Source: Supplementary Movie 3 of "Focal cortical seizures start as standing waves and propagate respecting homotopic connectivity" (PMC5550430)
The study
The authors induce focal seizures in primary visual cortex (V1) of awake, head-fixed mice with picrotoxin, a GABA-A receptor blocker, from a pipette in medial V1. They image the left hemisphere through thinned skull and compare the activity with the map of visual areas.

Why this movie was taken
It shows one example seizure and its oscillation analysis. The calcium sensor GCaMP6f is in pyramidal neurons (layers 2/3, sparsely layer 5); fluorescence reports population activity. Four panels show the same field: top left, fluorescence change (dF/F0, black to white, -0.1 to 2.5); top right, the same signal filtered at 6-11 Hz (cyan/blue negative, black zero, red/yellow positive); bottom left, oscillation amplitude from the Hilbert transform (black to white, 0 to 0.2); bottom right, phase as hue (-pi to pi), with colour stronger where amplitude is larger. White dashed lines are visual area contours. Picrotoxin recordings were acquired at 70 frames/s; playback speed is uncertain. No clock, scale bar or pipette mark is visible in the frames supplied.

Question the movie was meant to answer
How are 6-11 Hz oscillations, their amplitude and their phase arranged across the cortex over time during a seizure?

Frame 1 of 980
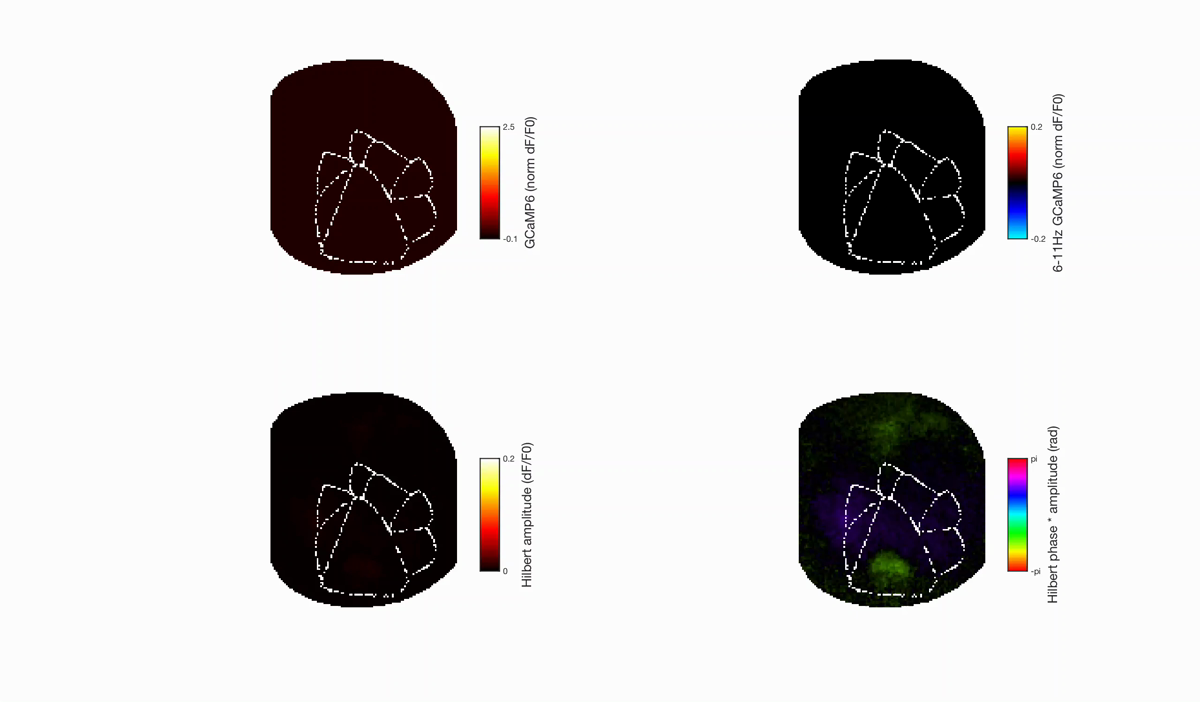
V1, the large triangular area, and the smaller higher visual areas around it form a network of pyramidal neurons that excite each other locally and, through long-range axons, at matching positions in the visual map. Normally, inhibitory interneurons acting through GABA-A receptors keep this recurrent excitation brief and local. Picrotoxin blocks those receptors' chloride channels, so neurons near the pipette in V1 can recruit each other into a seizure. The experiment asks whether the resulting 6-11 Hz rhythm stays at the focus, spreads to neighbouring cortex or follows connections between areas. GCaMP6f reports calcium entry during spiking, summed over many pyramidal cells and slower than the spikes themselves.

The cortex now shows no sign of a seizure: population calcium is uniform and close to baseline, and oscillation amplitude is almost zero, with only faint traces toward the broad, probably posterior end of V1 and in cortex beyond the visual areas. Phase splits roughly half a cycle between these patches and the intervening visual cortex. I would not read this as coordinated activity, because the filtered signal is zero everywhere here, and a filter starting at the recording's edge could produce such opposite phases. The frame alone cannot show whether the V1 patch marks the focus.

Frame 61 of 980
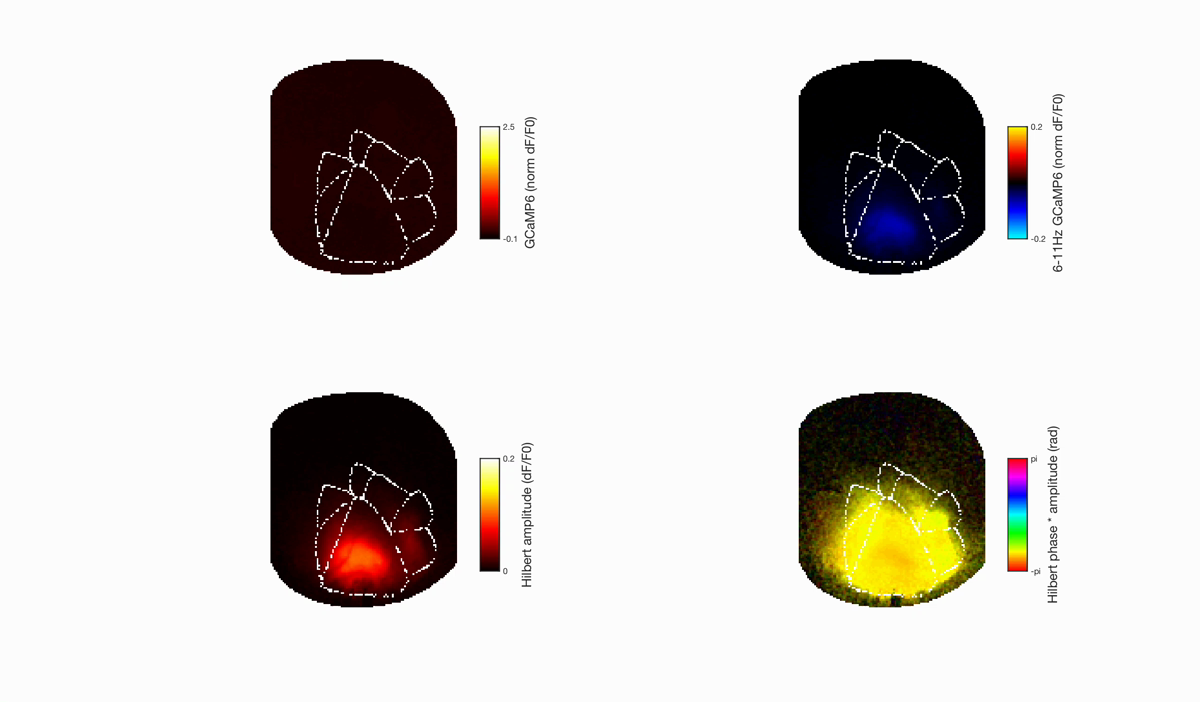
V1 pyramidal neurons are still quiet: with the picrotoxin pipette in V1, population calcium nevertheless stays at baseline everywhere, within about 0.03 dF/F0. The 6-11 Hz signal swings by roughly 0.05 in mid-to-posterior V1 and less in the visual areas on V1's lateral side, and its amplitude has climbed toward 0.1. A band-limited part of the calcium signal cannot truly swing while the calcium itself stays flat, so I do not read this as neurons starting to fire in rhythm. The band-pass filter probably spreads activity from neighbouring times into this interval.

The same caution applies to space. V1 and the weaker lateral patch share nearly the same phase, with a zone of lower amplitude between them, but without a calcium change this cannot show that the two are coupled. Sparse firing in a few disinhibited cells near the pipette could still go unseen, because GCaMP6f is averaged here over many quiet neighbours.

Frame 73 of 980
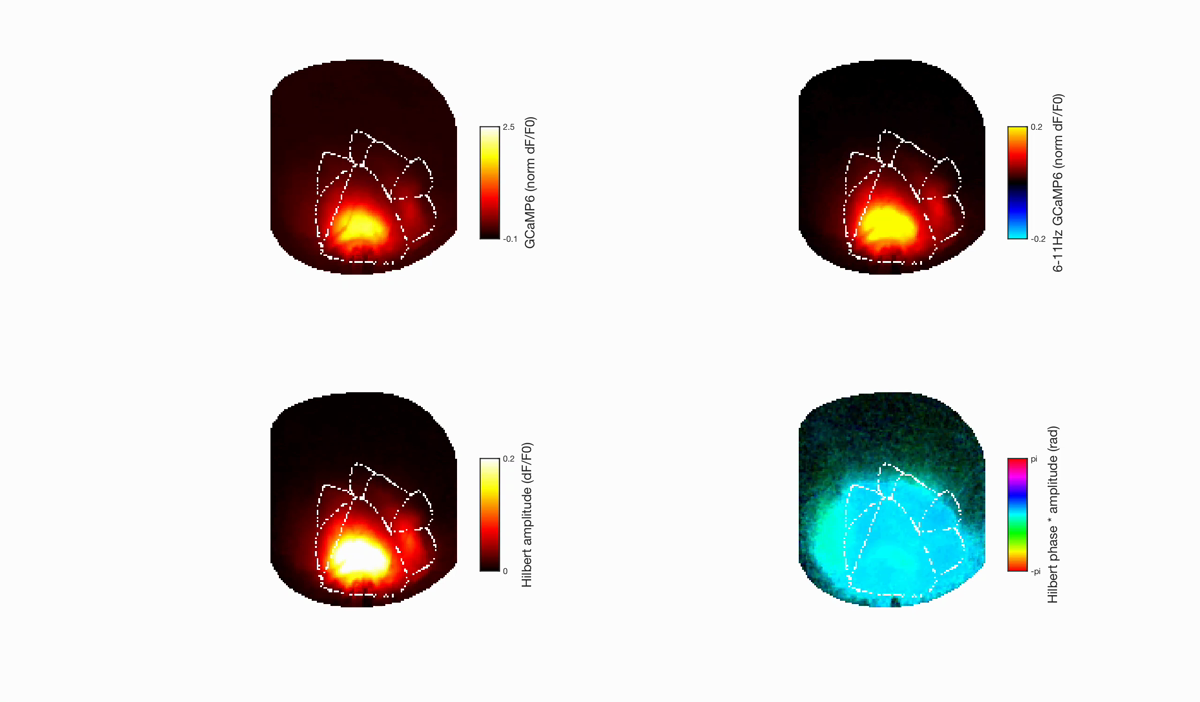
V1 pyramidal neurons now fire a large synchronous discharge, the first epileptiform event. Their calcium stayed at baseline through frame 69, then rose abruptly to a dF/F0 near 2 in mid-to-posterior V1 by frame 73, within about 60 ms at 70 frames/s. Such a steep rise fits recurrent excitation running away once picrotoxin has removed fast inhibition; one discharge does not yet make a sustained seizure.

The lateral visual areas discharge too, at dF/F0 about 0.5, as a weak separate patch beyond a slightly dimmer gap. The same animal's retinotopic map labels this area LM. Mouse V1 projects to the surrounding areas in register with its map of visual space [PMC5218535], so V1 axons probably drive the matching site there. V1, LM and the cortex medial to V1 have all completed a similar share of their rise, about 50-70%, by frame 71, and phase is nearly uniform. The discharge therefore stands in place across the areas, with no spreading front slow enough to resolve, so the direction of recruitment remains inferred.

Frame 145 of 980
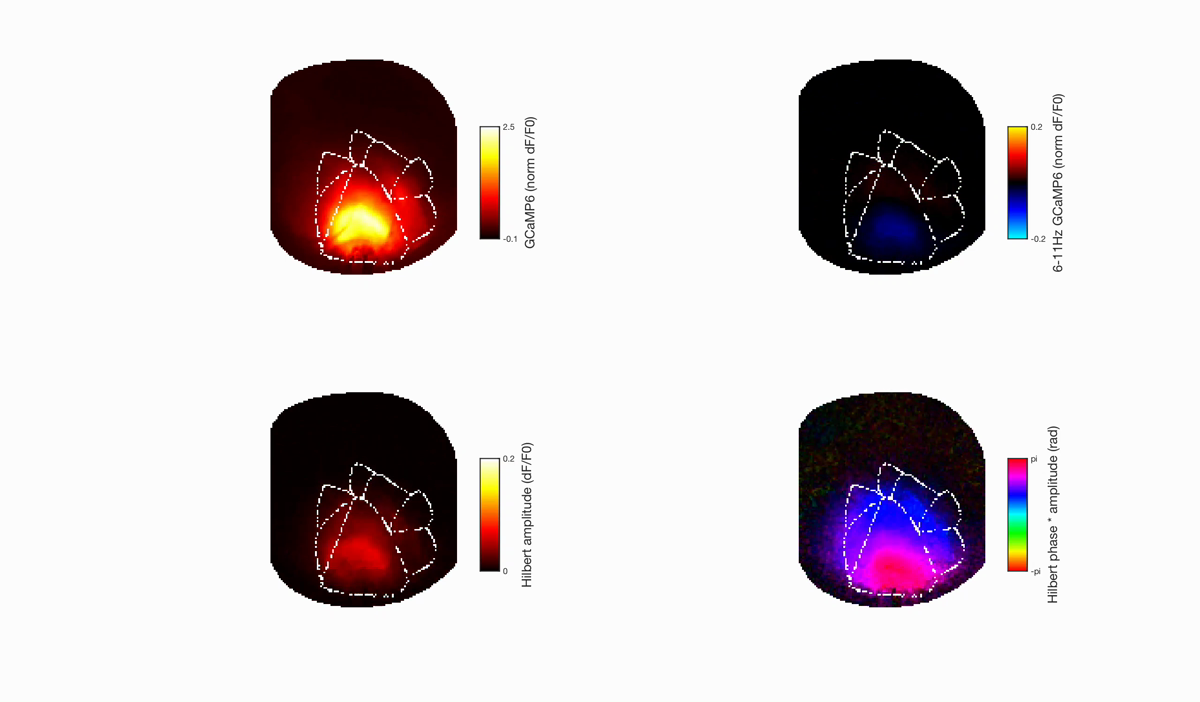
V1 pyramidal neurons have moved from a single discharge into sustained seizure activity. The first discharge largely subsides: V1 calcium more than halves by frame 89, with a time constant of 0.2-0.4 s that fits GCaMP6f clearing after firing stops. Small bursts follow at frames 93 and 101, then one about every 8 frames, roughly 8.4 Hz. Each starts before the last has cleared, so calcium climbs in steps to above 2 in mid V1 by frame 143. Recurrent excitation probably re-ignites faster than the cells recover. LM and the cortex medial to V1 show the same steps at lower calcium, so axonal drive and local spread may both contribute, although scattered light may fill some of the gap. Anterior cortex stays near baseline.

Around frames 143-149 V1 calcium barely dips where a lull was due, and amplitude falls to about 0.07. Phase, mostly uniform at strong amplitude, now differs, with V1's focus ahead of its surround by perhaps a quarter cycle. That could reflect delayed recruitment outward, but phase is less reliable when amplitude is low.

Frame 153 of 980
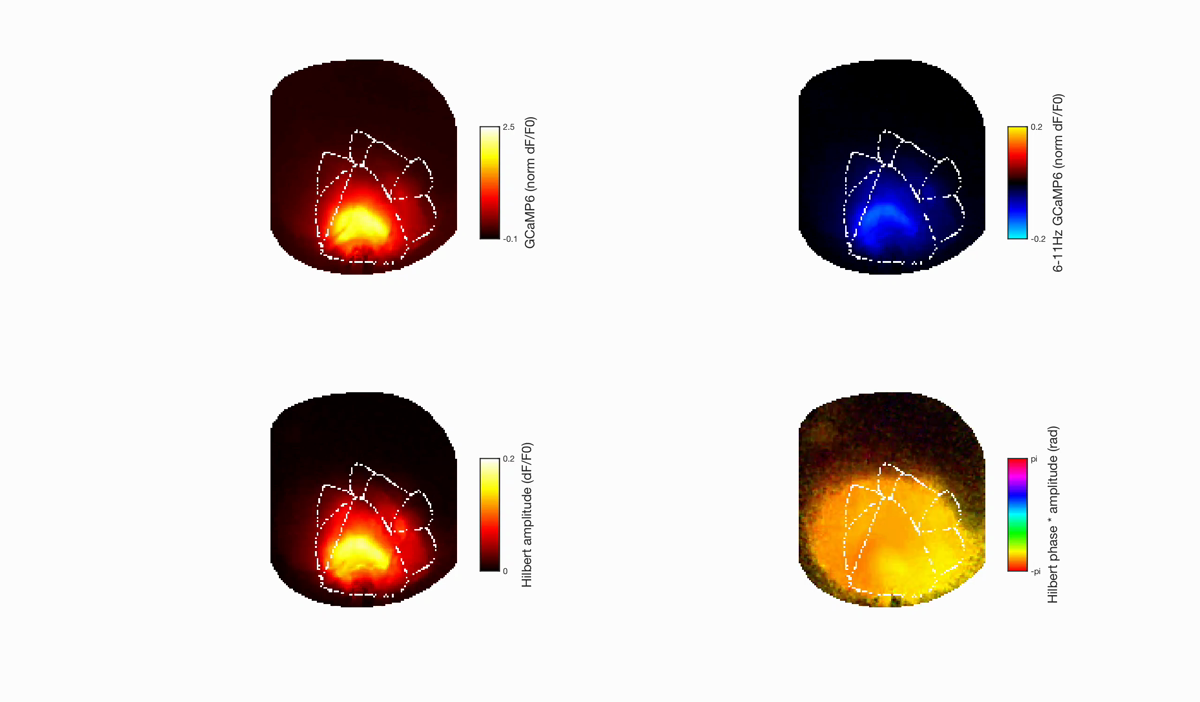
V1 pyramidal neurons return to a strong shared rhythm while the seizure discharge continues. The filtered signal swings from positive to a deep trough, and amplitude more than doubles from about 0.07 to near 0.2 at its peak in V1. Calcium falls only partly, so the trough marks a brief lull in firing on a raised baseline. After-spike potassium currents and synaptic depression could quiet the cells after each burst, even with GABA-A inhibition blocked. The filter may also blend in neighbouring bursts.

The probably lateral visual areas share the trough more weakly, and their calcium falls too, as expected if V1 axons couple them to the focus. Phase becomes nearly uniform, with these areas and posterior V1 slightly ahead. My earlier quarter-cycle lead of the focus therefore probably reflected weak amplitude, not outward recruitment. The new small lead does not make the lateral areas the source; a faster local calcium decline could also produce it.

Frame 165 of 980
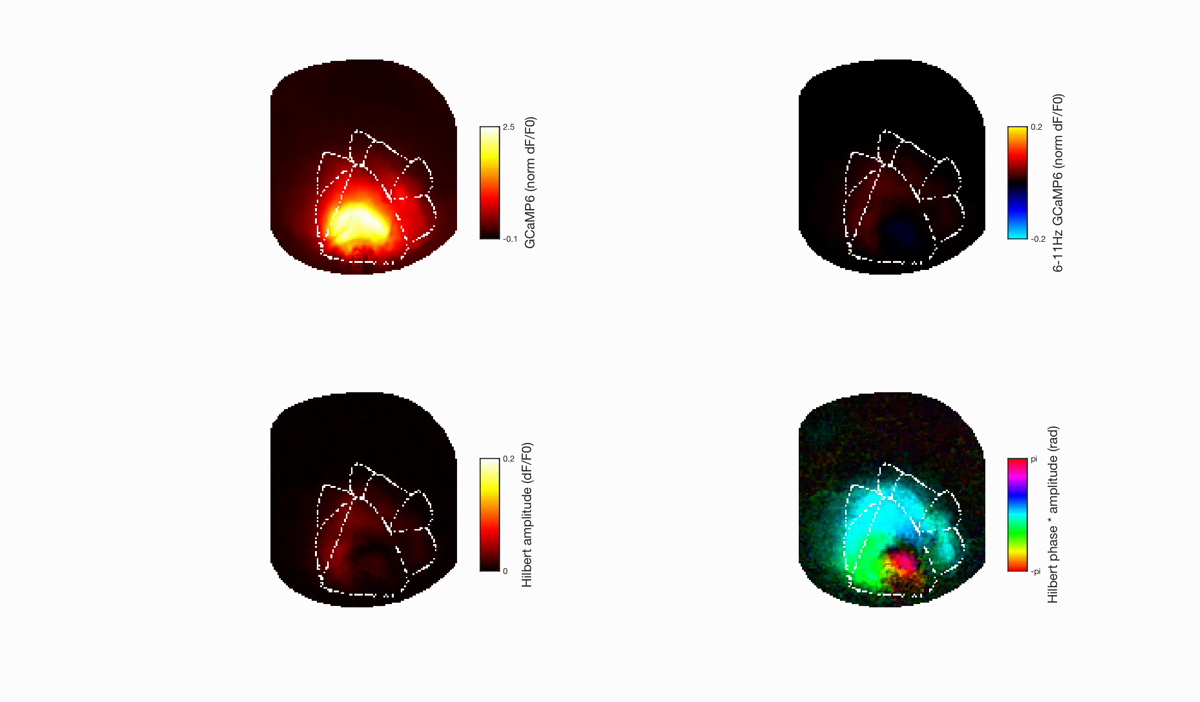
V1 pyramidal neurons complete about one more shared 6-11 Hz cycle, from trough to peak to trough, then lose that rhythm while their activity stays high. Amplitude falls from near 0.2 to about 0.05 or less, yet V1 calcium is as high as before, or higher and broader, and the lateral areas remain raised. From frame 163 calcium holds where the next lull was due, so the seizure has not paused: the cells probably keep firing through it, or fire less in step. Sensor saturation is an unlikely cause, because the lateral areas lose their swings as well at only a quarter of V1's calcium.

The rhythm fades earliest and deepest in a patch of posterior V1 that kept a small phase lead, up to about 0.07 of a cycle, through the strong cycle. That lead makes a real local timing difference more likely, perhaps from earlier bursting near the focus. By frame 165 the patch is weakly negative while surrounding visual cortex is weakly positive, and phase changes steeply around it. Amplitude in the patch is then below 0.01, too low to claim a rotating pattern.

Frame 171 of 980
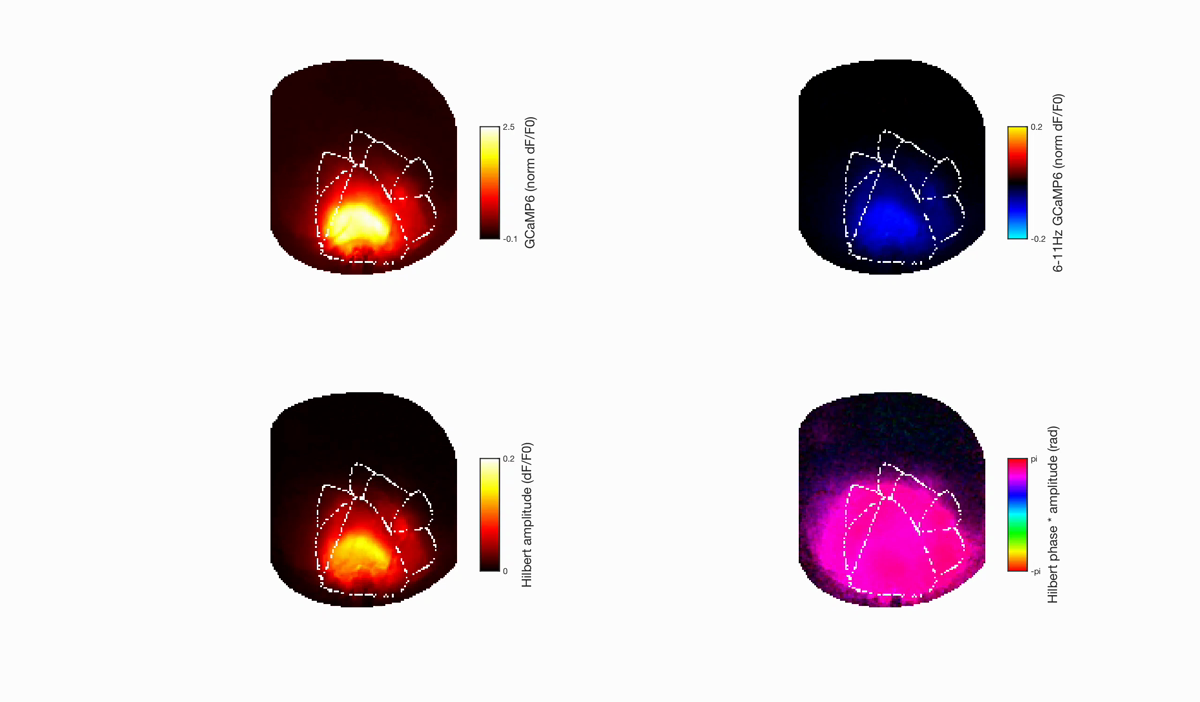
V1 pyramidal neurons fall back into a shared 6-11 Hz rhythm while the seizure discharge continues. The filtered signal rises to a modest peak across V1, then swings to a trough, and amplitude recovers to roughly 0.13. Raw calcium stays high and begins to dip in V1, in LM and medial to V1 together, so a brief lull again rides on sustained firing. The swings return at similarly high calcium, which also argues against GCaMP6f saturation as the cause of their loss; prolonged or less synchronous firing fits better.

The steep phase pattern around posterior V1 vanishes within a few frames, which argues against a stable rotating wave. V1's centre first lags its surround, by up to a fifth of a cycle, then the visual areas become nearly uniform in phase, including the lateral areas, which oscillate more weakly and slightly ahead. These differences exist only while amplitude is low, and the calcium dips together, so I would not read them as circuits running out of step.

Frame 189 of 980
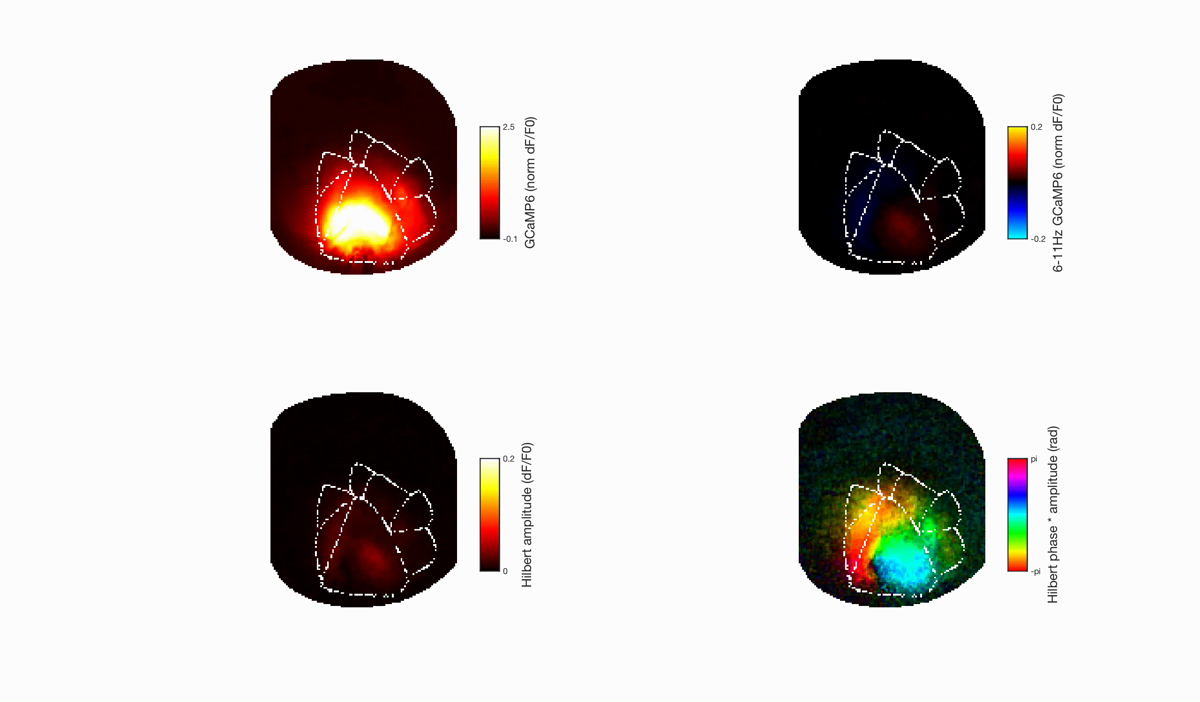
V1 pyramidal neurons keep the shared rhythm for about two more 6-11 Hz cycles, then lose it while overall activity climbs. Amplitude strengthens slightly at first, then falls to roughly 0.02, yet V1 calcium rises and broadens. From frame 183 the calcium holds a plateau with only small ripples. The lateral areas and the cortex medial to V1 flatten as well, well below sensor saturation, so firing is probably becoming more continuous or less synchronous, as it did around frame 165.

Posterior V1 runs slightly ahead of its surround while the rhythm is strong, by up to about 0.07 of a cycle at frame 183, and weakens early. By frame 189 its phase appears nearly half a cycle ahead, but amplitude there is only about 0.01. The calcium itself shows one small bump at that moment, peaking together in posterior V1, anterior V1, LM and medial to V1. The small lead is therefore credible, while the final half-cycle gap is not evidence that posterior V1 has broken away with its own rhythm.

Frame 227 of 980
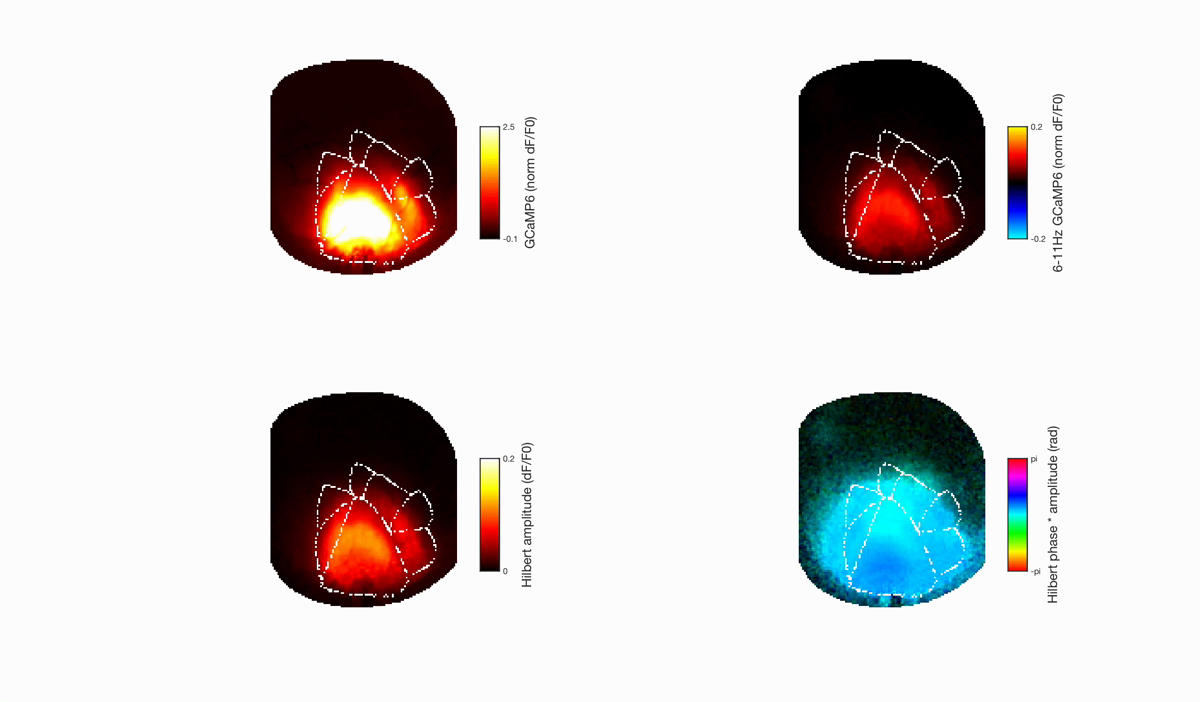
V1 pyramidal neurons stay in intense seizure discharge while their shared 6-11 Hz rhythm nearly disappears, then re-forms. Around frame 202 amplitude is close to zero and the filtered signal almost flat, yet V1 calcium remains very high. V1's core is near the top of the display, but posterior V1, LM and the cortex medial to V1 are well below it and ripple by only about 0.05, so the loss of rhythm is real. The cells probably fire out of step or nearly continuously.

The seizure meanwhile builds in its surround: LM rises from about 0.65 to 0.95 and the cortex medial to V1 from about 1.3 to 1.6, while posterior V1 gains little. As a weak rhythm returns, V1's medial flank appears ahead of the rest, but amplitude is too low to trust its phase.

By frame 227 V1 and the flanking visual areas swing positive almost together, with posterior V1 slightly ahead and amplitude near 0.1. A synchronous burst has probably recruited both through recurrent and inter-area excitation; filter smearing of that burst could explain some of the weaker preceding rhythm.

